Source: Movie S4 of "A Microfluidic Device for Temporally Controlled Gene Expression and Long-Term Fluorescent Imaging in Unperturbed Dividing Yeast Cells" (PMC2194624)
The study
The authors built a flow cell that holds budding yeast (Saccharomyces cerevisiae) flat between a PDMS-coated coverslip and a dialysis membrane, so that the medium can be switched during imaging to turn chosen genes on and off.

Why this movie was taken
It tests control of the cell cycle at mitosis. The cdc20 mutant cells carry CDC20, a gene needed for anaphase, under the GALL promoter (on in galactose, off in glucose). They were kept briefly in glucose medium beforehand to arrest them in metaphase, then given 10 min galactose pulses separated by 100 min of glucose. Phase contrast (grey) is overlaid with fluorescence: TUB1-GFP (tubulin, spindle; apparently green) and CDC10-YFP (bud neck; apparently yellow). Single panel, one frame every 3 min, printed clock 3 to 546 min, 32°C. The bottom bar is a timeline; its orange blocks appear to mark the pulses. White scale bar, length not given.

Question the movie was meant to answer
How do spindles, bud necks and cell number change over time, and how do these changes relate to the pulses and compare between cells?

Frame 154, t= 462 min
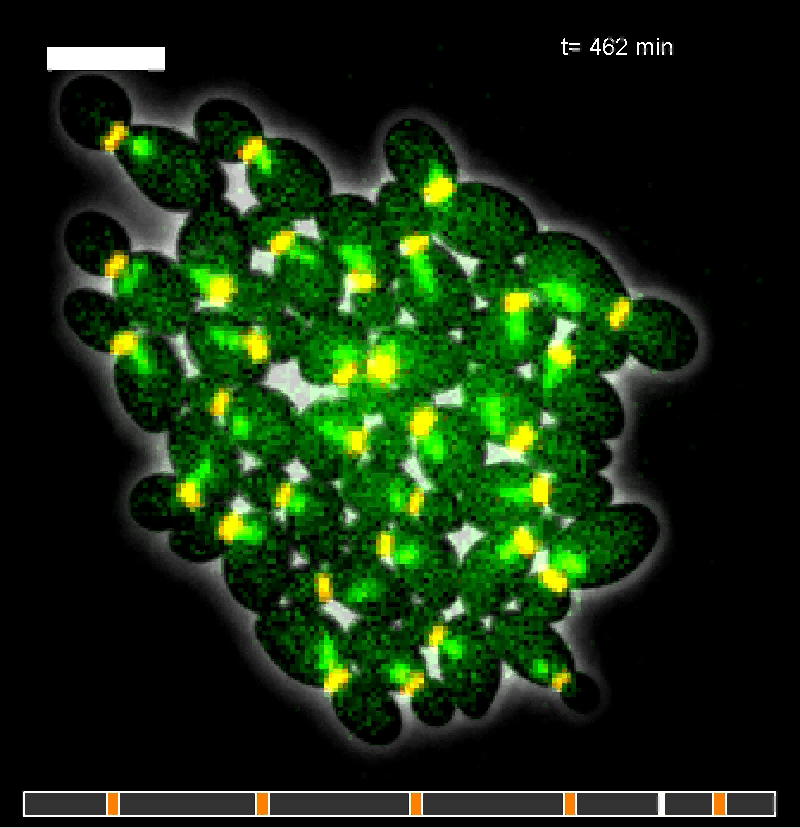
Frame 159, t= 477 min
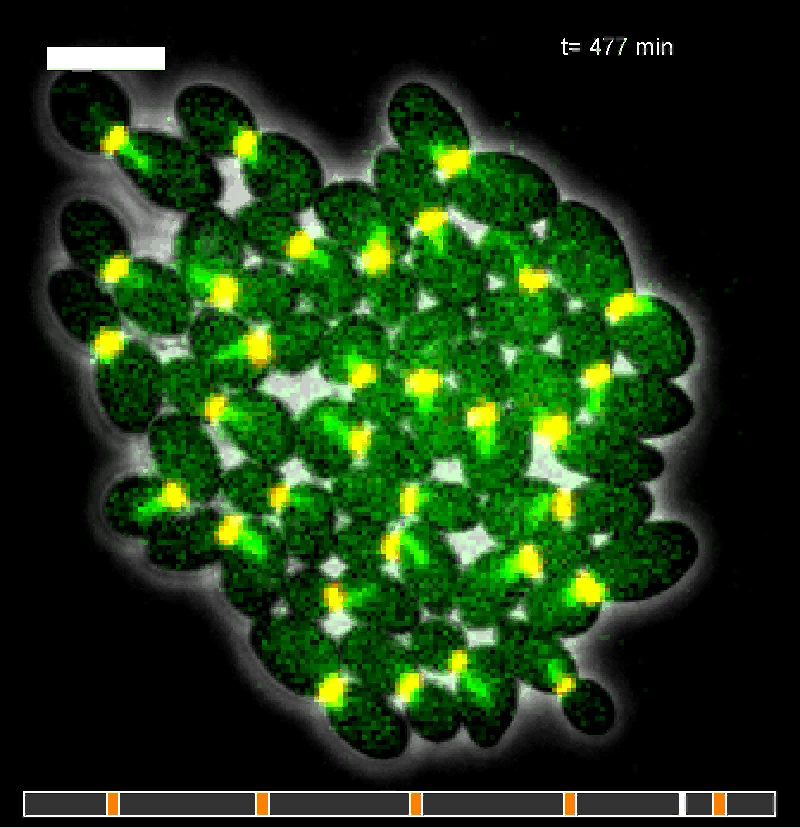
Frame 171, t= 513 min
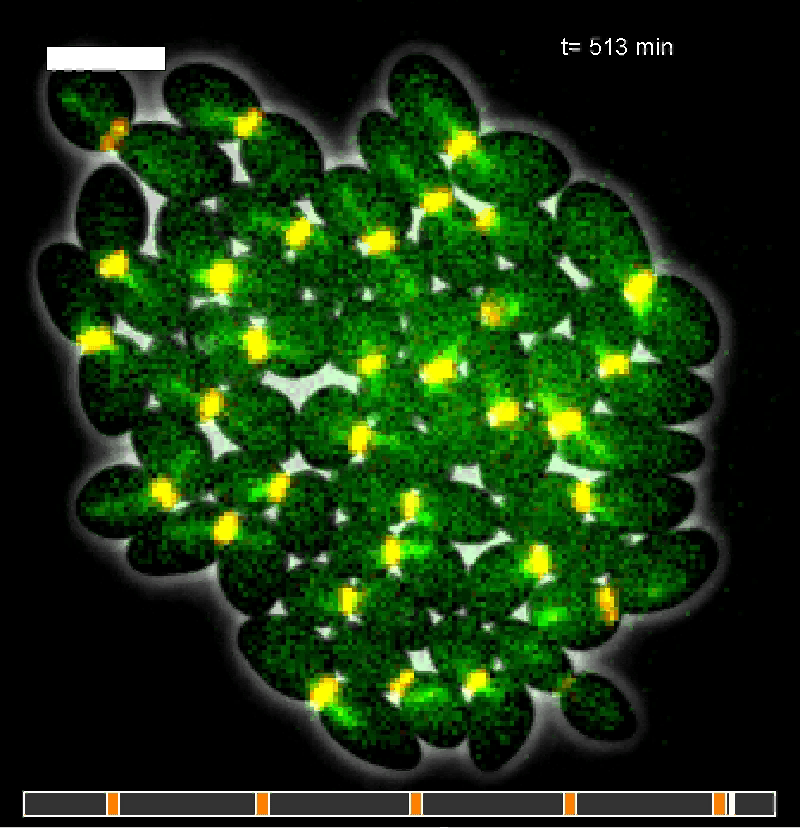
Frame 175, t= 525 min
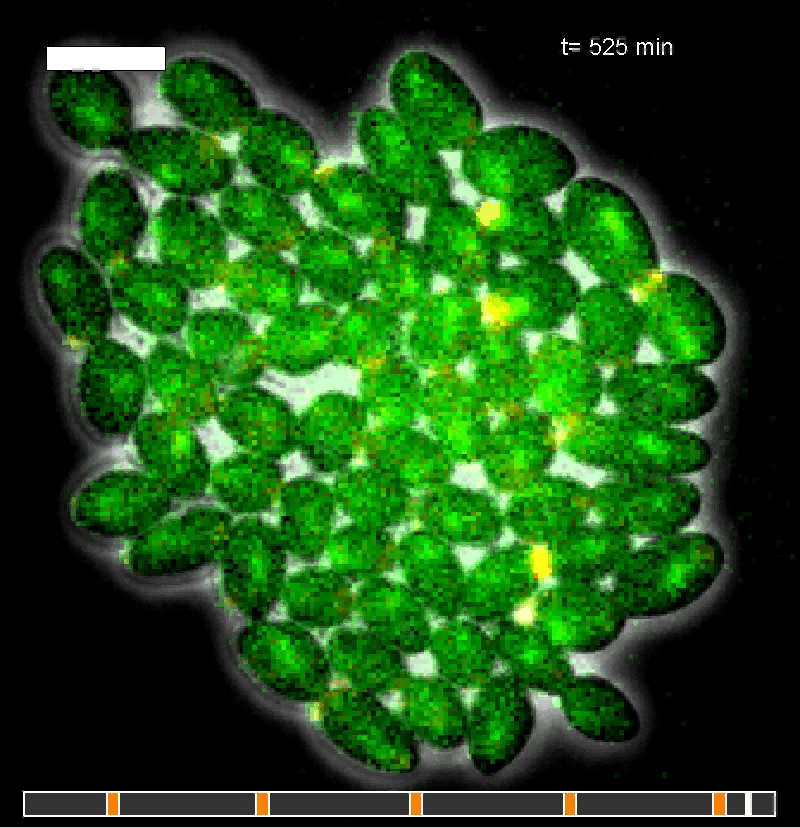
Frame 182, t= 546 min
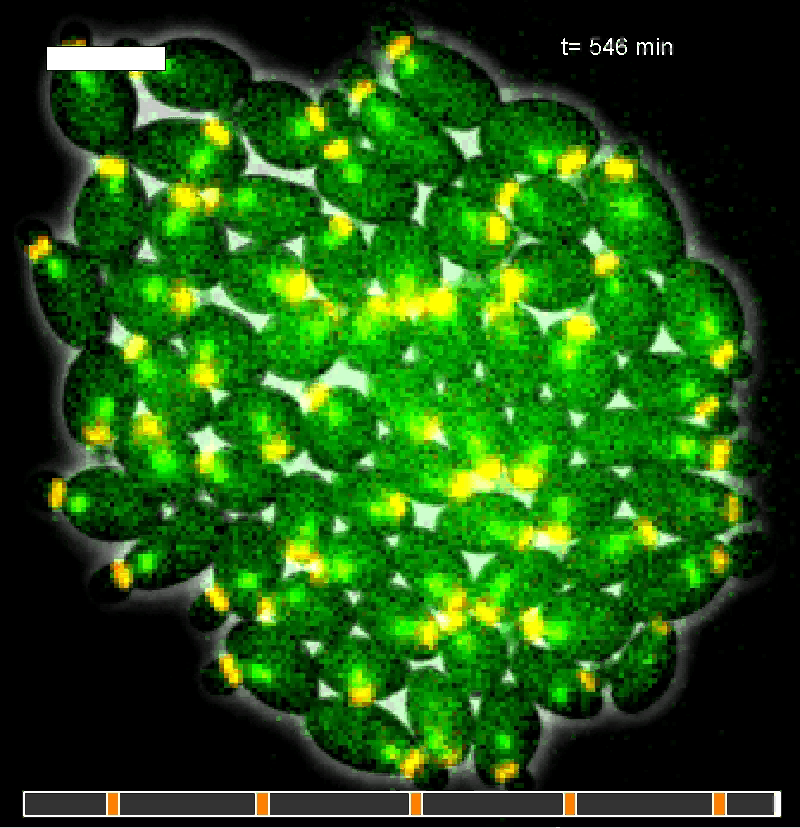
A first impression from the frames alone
Escaped cells act as an internal control: a Cdc20 pulse early in the cycle does not force exit. This pair loses its Cdc10 collar by about 483 min, while its neighbours stay arrested. Two new Cdc10 patches appear nearby by about 492-501 min. The fifth pulse therefore reaches these cells early in a new cycle. Their young collars persist and brighten through 513-528 min, while most metaphase-arrested neighbours lose theirs. This suggests the pulse only lets cells already in metaphase proceed and cannot trigger septin disassembly at every stage. Cdc20 works through the APC/C and is kept in check by low APC/C phosphorylation early in the cycle and by the spindle checkpoint, so this is plausible. The movie ends before showing whether pulse-made Cdc20 lasts long enough for these cells to skip their next arrest. Cell overlap makes the lineage moderately certain.

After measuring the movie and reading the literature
Newly budded yeast ignore a division-triggering pulse
One yeast pair divided about 16 minutes before the last Cdc20 pulse and rebudded, and its two new bud-neck rings outlasted the pulse while all 31 older rings vanished, but rings of that age never vanish in unpulsed cells either and the film ends too soon to tell more.

What cannot be tested comes first: this film does not show whether the pulse-made Cdc20 acts later in these cells, nor whether the cells needed the pulse. The case is one pair, two collars, one pulse.

The budding yeast here are held in metaphase in glucose and released by 10 min galactose pulses that make Cdc20. The first reader noticed a pair that divides ahead of the fifth pulse and proposed it as a control for cells pulsed early in the cycle.

The event is real. The fifth pulse lasts about 499-509 min. Of 32 collars present at 480 min, only one collapses before the pulse, at 483, with tubulin signal on both sides of the neck. Two new collars appear at 492 and 495 min beside the two sister cells, with spindle signal on the correct side; the lineage is likely, not certain. At pulse onset they are 7 and 4 min old. All 31 older collars are lost by 540 min, and 61 of 61 across the five pulses, while both young ones remain at the last frame.

The meaning is modest. A just-budded cell has not replicated its DNA or built up mitotic CDK, so rapid anaphase is not expected whatever its Cdc20 level. The missing comparison is with unpulsed collars of the same age, and I ran it: 46 of 46 persist to at least 48 min and brighten along much the same curve, apart from isolated low and high points in the young two. So the pair looks as if no pulse had come. But the film ends when its collars are 54 and 51 min old. The shortest secure collar life here is 60 min, and wild-type lives run 51-69 min with median 54. A pulse that let these cells pass straight through their next metaphase would look the same. What is excluded is immediate forced exit in these two cells. Nor is it shown that only metaphase cells respond: a collar 35 min old at the first pulse was lost about 25 min later, its stage unresolved.

The pair is also a weak control. Its previous collar lasted 63-69 min, near wild type, as if it never arrested. Leaky or leftover Cdc20 is the simplest reason, untested here.

The text does not discuss this, but Fig 5d draws one branch dividing about 21 min before the middle of pulse 5 that rebuds and stays budded; Fig S5b gives no hint of it. PMC2949745 states that APC-Cdc20 works at high CDK and that undegradable Cdc20 at normal level hardly disturbs replication, although strong overexpression can. The finding is a correct anecdote, already drawn, with an expected meaning.

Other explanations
(a) The pair does not depend on the pulse (leaky or leftover Cdc20, or a heritable change). For: its previous collar lasted 63-69 min, near wild type (51-69 min), as if never arrested. Against: nothing decisive; a second unaided division would fall after the end. About 0.8 as the cause of the early exit, heritable form about 0.15. It is compatible with the main account but removes the pair's value as a control.
(b) The patches belong to other cells. For: crowding. Against: exactly two, 3-6 min after the old collar goes, beside the two sisters, with spindle signal on the right side; Fig 5d scores one such pair. About 0.1.
(c) The pulse did not reach these cells. Against: adjacent cells lost collars on schedule. Under 0.03.
(d) Display scaling, focus or saturation explains the brightening. Mean green display level rises from about 50 to 90, so this may be part of the brightening; it cannot explain presence, since neighbours vanish in the same frames.

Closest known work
PMC2949745 (passages opened; Regulated degradation of the APC coactivator Cdc20, 2010) is the nearest: Cdc20 binds CDK-phosphorylated APC and APC-Cdc20 is active at high CDK; Cdc20 is destroyed as cells pass through G1 into S; known APC-Cdc20 substrates are stable before anaphase; destruction-box-less Cdc20 at endogenous level has at most minor effects on replication. It also notes that strong overexpression was reported to interfere with S phase, so early Cdc20 is not always without effect. Same: early Cdc20 does little. Differs: no short pulse followed in single cells. Left as new: only the anecdote of one pair, 2 collars.
PMC2194624 (opened, source): draws the pair in Fig 5d, no discussion.
PMC4792957 (abstract only): human interphase APC/C-Cdc20 is held off by cyclin A2-Cdk2; same principle.
PMC4016136 (abstract only): model of periodic CLN2, not Cdc20.
PMC2175139 and PMC2196868: tried, not in the collection.

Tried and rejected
Cursor calibration first picked up the pulse-block borders and failed; printed pixel positions were used. Other early escapes to raise n: none among collars at 480 min, none in Fig 5d. Dose curve against collar age: impossible, no case between 7 and 35 min. Shortening or skipping of the next arrest: impossible, movie ends. My first minimum lifetime (57 min) and 'exit at collar age 43 min' were withdrawn after a check showed that collar by 450 min. The 46-min ages of the two tracks starting at 453 min were tracking breaks. Wild-type tracking gave only 19 usable tracks, biased to early uncrowded frames. Cell outlines were not segmented.

